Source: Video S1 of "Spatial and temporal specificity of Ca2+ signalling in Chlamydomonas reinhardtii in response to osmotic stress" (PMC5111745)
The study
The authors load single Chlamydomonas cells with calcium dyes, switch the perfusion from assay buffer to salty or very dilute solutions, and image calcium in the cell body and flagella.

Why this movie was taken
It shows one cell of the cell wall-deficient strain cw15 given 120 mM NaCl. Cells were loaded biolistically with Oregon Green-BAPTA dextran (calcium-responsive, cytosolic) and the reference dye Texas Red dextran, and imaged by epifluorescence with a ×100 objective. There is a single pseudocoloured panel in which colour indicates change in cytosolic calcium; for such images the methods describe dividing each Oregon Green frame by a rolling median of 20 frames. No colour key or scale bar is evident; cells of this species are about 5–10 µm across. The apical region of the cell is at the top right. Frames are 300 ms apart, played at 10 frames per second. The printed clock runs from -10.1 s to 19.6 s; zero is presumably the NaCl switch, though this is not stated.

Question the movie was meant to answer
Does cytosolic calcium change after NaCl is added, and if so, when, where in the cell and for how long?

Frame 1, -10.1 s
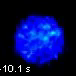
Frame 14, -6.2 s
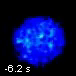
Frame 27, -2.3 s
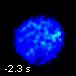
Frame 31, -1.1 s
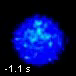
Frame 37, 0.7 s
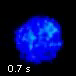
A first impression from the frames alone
A basal-flank site keeps reappearing before, during and after the calcium pulse. Seen: a small patch of raised Oregon Green-BAPTA signal appears in roughly the same neighbourhood of the otherwise low basal half in many frames. Before zero it is there at about -10.1, -9.5, -6.2, -4.4, -3.5, -2.6, -2.3 and -1.1 s. During the pulse it is the strongest basal patch, from 4.6 to 6.7 s. It appears again around 7.6-8.5, 11.2, 13.6, 14.5-15.1 and 17.2-18.7 s. It is weak or absent in others, such as -8.6, -6.8 and 10.9 s. The notes dismissed each appearance separately as noise or movement, but random noise should be scattered over the basal half. Its position does wander by about a tenth of a cell diameter. Inference: this may be a pocket of cytosol between chloroplast lobes, where calcium-dependent light is less diluted by calcium-insensitive light, so it shows flicker and pulse alike. A local store or channel cluster that fires on its own is the more interesting alternative. The 7.9-8.5 s patch is confounded by the cell shift, and no statistics were done.

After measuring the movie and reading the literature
Recurring basal calcium spot is mostly fixed contrast
In one salt-shocked alga a spot near the rear edge really is brighter than its surroundings in nearly every quiet frame and during the calcium pulse, so it looks like a lasting feature, plausibly cytosol seen between parts of the chloroplast, more than a site that fires repeatedly, although a small slow calcium rise there cannot be excluded.

A Chlamydomonas cell is largely filled by a cup-shaped chloroplast that excludes the cytosolic calcium dye. The first reader saw a spot near the rear flank light up repeatedly before, during and after the salt-induced calcium pulse. Does something fire there, or is the spot simply a place where more cytosol is seen? The test that would decide, the reference dye and chloroplast images of this cell, is not available, and there is no second movie.

The spot itself is real. It is the strongest local basal feature in the pulse. In quiet frames it is brighter than its neighbours along the margin in five of five blocks, and in all 19 frames the reader named. But it is also brighter in 56 of 60 other quiet frames. It is therefore a lasting contrast that becomes conspicuous at times, rather than a spot that is usually absent.

Distinct events are not shown. After subtracting each pixel's own level, peaks at the spot number 10 against 7.6 expected before salt and 4 against 5.3 after. Across basal pixels, brightness in one period predicts how often pixels turn pale in the other (rho 0.82 and 0.88) and how strongly they respond in the pulse (0.77 and 0.74). The patch at about 8 s coincides with a two-pixel shift and dimming at opposite edges, so movement is the likely cause.

A cytosol pocket between chloroplast lobes is the best explanation, about 60% likely. In another cell the paper's confocal figure shows a dye-filled channel reaching the margin, and electron microscopy shows clefts and holes in such chloroplasts. For this cell it is inference. A rolling-median ratio should also have flattened fixed contrast, so some undescribed display step must be assumed.

Some measurements go against a purely fixed feature. Slow variation at the spot before salt is 1.72 times that expected for its level, the 98th basal percentile, falling to 1.26 times after. It comes largely with one rise of perhaps 2% lasting about 4 s; the window was chosen after looking, and a larger rise occurs elsewhere. Simulated puffs of about 3% would have been missed by my variance test. An independent calcium source therefore remains possible, at about 12%.

The source paper reports the apical wave and shows the dye geometry, but in what I read and in all seven main figures it does not describe this spot. What is left is a modest case of known anatomy, in one cell.

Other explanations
1. Local store or channel cluster active on its own, on top of or instead of the pocket: about 12%. For: slow variance 1.72 times expected before zero, the slow rise, lag 1-2 autocorrelation 0.56 (94th cell percentile), no correlation with the apical zone before (r=-0.01), weak after (0.20). Against: no excess of brief residual peaks, slow excess does not repeat after (77th percentile), larger slow rise elsewhere, no visible lead in the pulse. Sensitivity is poor: 4-8 added events of 0.25 units gave SD ratios 1.16-1.18, like the observed 1.16.

2. Noise and movement alone, no structure: about 5%. For: flecks in Texas Red panels of another cell (Fig. 3); the 7.9-9.1 s patch fits movement. Against: positive contrast in 5/5 blocks.

3. Lasting difference that is not a cytosol pocket, such as locally different calcium, dye behaviour, focus or a display step: about 15%. Not separable without raw two-dye images.

4. Mixed or other causes: about 8%.

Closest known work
Nearest: PMC5111745 (source; opened, passages and all main figures). Same dye, salt treatment and movie; reports the apical wave and, in another cell, the dye channel between lobes. What is left as new: only that one basal site in this cell has lasting extra contrast.

PMC11698768 (opened, passages): C. reinhardtii chloroplasts with a flank cleft and many holes, some about a third of the cell length. Supplies the anatomy; no calcium imaging.

PMC12050392 (opened, passages): cameleon imaging of cytosol and chloroplast under NaCl, with a pyrenoid rise. Different sensor and compartment; no recurring basal cytosolic site in the passages read.

PMC4002475 (opened, passages): limits of puff detection with single-wavelength dyes, in Xenopus oocytes; method only.

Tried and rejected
My first report called the effect an artefact and leaned on the strict brightest-spot count; the neighbour-contrast test showed the spot is genuinely persistent, so that label was dropped. The count also omitted frame 14, now included. Same-frame rho 0.97 was replaced by cross-period tests. Background subtraction near the margin was dominated by cell edge and clock digits. The unregistered comparison was affected by a 2 px shift and ended in an error. P values are nominal: events are autocorrelated and overlapping sites were tried. Variance is a weak detector of sparse puffs, so no absence is claimed. Literature searches gave no direct match.

